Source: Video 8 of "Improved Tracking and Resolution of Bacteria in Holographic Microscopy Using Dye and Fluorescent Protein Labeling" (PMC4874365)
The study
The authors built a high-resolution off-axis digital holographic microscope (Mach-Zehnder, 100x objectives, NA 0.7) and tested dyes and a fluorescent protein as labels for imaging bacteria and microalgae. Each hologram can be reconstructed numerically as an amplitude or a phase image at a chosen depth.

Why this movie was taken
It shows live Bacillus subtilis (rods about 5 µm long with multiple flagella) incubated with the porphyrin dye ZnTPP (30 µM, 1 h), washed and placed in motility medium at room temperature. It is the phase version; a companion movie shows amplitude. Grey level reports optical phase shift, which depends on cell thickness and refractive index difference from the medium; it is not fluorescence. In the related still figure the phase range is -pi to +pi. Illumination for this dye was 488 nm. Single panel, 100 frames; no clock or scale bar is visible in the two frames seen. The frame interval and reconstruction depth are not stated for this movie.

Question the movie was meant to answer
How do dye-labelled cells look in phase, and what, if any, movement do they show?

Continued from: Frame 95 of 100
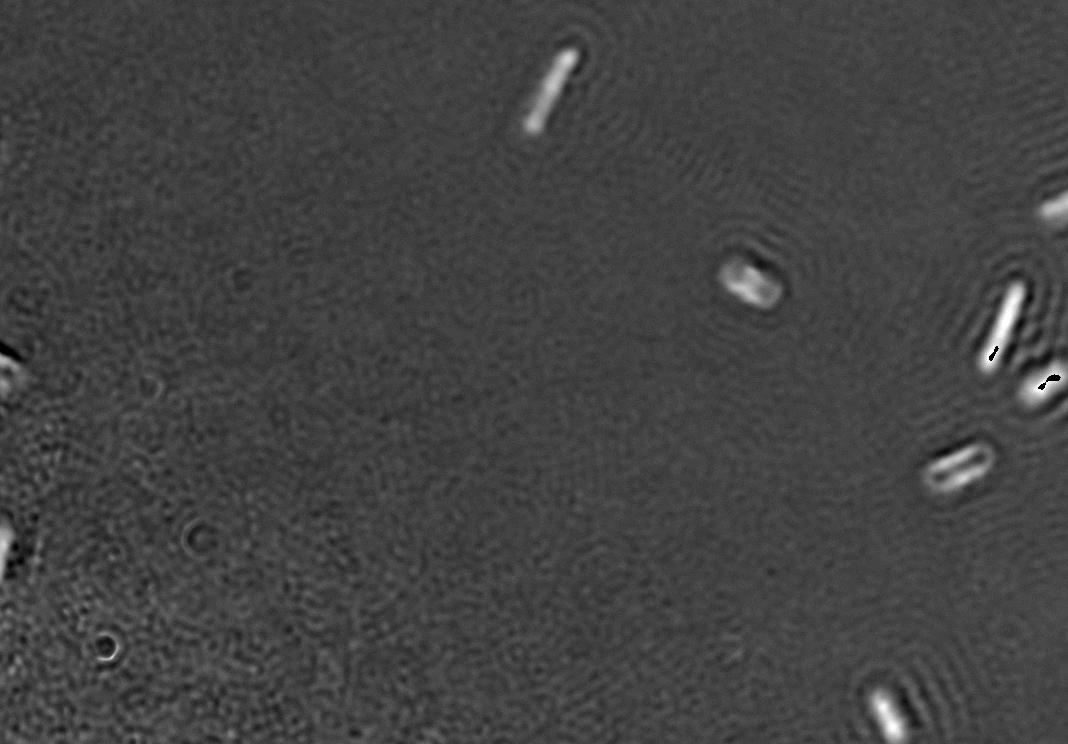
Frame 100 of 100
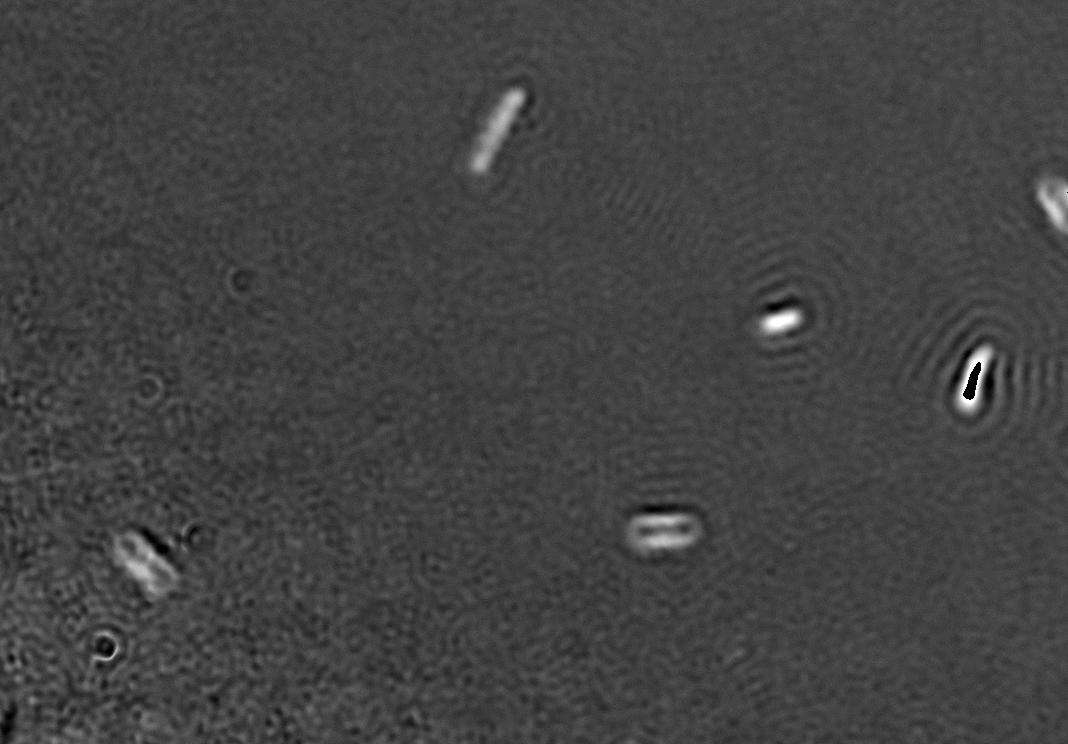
Flagellar propulsion persists to the end. The paired-edge rod swims more than four body lengths, its axis levelling as its path bends from down-left to leftward. The left rod swims in, curves downward, and its axis turns steep before rocking back. Frame 99 exactly repeats frame 98, so their equal steps over one and two frames mean steady speed.

The right slim rod foreshortens while its wrapped core expands, so it is probably tilting and stacking more cytoplasm along the light path. Its lower end now advances about half a length, weakening my tethering reading. A wrapped neighbour passes it, rounds up and leaves. The short rod slows, narrows and brightens as its axis turns counterclockwise, consistent with tilt or refocusing. The top rod slides obliquely to its axis, so drift probably adds to any weak swimming.

Across the movie, many ZnTPP-treated cells keep the motor power to run and reorient. Their phase patterns mainly follow tilt and depth, and cannot locate the dye; without an unlabelled control, partial impairment remains possible.

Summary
*Bacillus subtilis* swims by turning helical flagella with ion-driven motors; the rod counter-rotates, and rearranging the bundle can redirect it. The flagella are unresolved here, so propulsion is inferred from body movement. By frame 5, neighbouring rods were travelling along their axes in different directions, and by frames 24–27 two had passed each other on opposite courses, which excludes a single shared current. From frames 23 to 59, a long, curved swimmer advanced while alternating between C and S shapes, probably a helical body rolling. Between frames 52 and 68, one rod nearly stopped, turned apparently end-on, then tipped back; by frame 75 it was running again. Other rods ran several lengths with rocking axes (frames 75–95), and one stopped and backed away (86–90). A short rod stayed in view throughout, mostly creeping and tilting. Runs continued to frame 100. Twenty-seven of the 100 frames exactly repeat the one before; between distinct frames, running rods move at a steady pace, typically about one body length per image. Absolute speeds cannot be given because the frame interval is unknown.

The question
The movie answers this partly. It is clear on movement: many ZnTPP-treated cells swim, wobble and reorient (frames 5, 24–27, 52–75, 80–100), while a few barely travel. It is also clear on appearance: cells stand out from the medium as evenly bright rods, paired edges, rings or spots, some with wrapped cores (frames 1, 27, 49, 75, 100). Individual cells switch between these forms, so tilt and depth probably explain much of the pattern; one large wrapped core (frame 80) coincides with two overlapping cells. The movie does not show where ZnTPP sits, whether it adds to the phase delay, or whether it impairs swimming; these need unlabelled cells and known timing.

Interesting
1. The long swimmer (frames 23–59) keeps cycling between C and S shapes, reversing its C about every three to five distinct images. It is about three times the short rod's length, and in the matching amplitude movie its parts come into focus differently, so it extends through depth. A bent cell or pair seen only in that wider field instead keeps two straight arms and an angle. I am fairly confident that the swimmer rolls and favour a helical body, but a chain of unseparated daughters is not excluded. Two slim rods (frames 86–97) are also clearly longer than most neighbours. Membrane or septum staining with faster three-dimensional tracking would separate these possibilities.

2. The short rod creeps while neighbours run past (frames 68–75). It may have few working flagella, a weaker ion gradient or dye damage, or be held by a nearby surface. I am confident of the contrast, but not its cause. Flagellar and membrane-potential dyes, tracer beads and unlabelled controls would test this.

3. Reorientation takes different forms: one rod tips end-on and turns slowly before running (52–75), while another backs up (86–90). Bundle loosening could produce both, and the second might be a true reversal. I am moderately confident of reorientation, less so of reversal. Fluorescent flagella, or *cheY* mutants with altered motor switching, could test the mechanism.

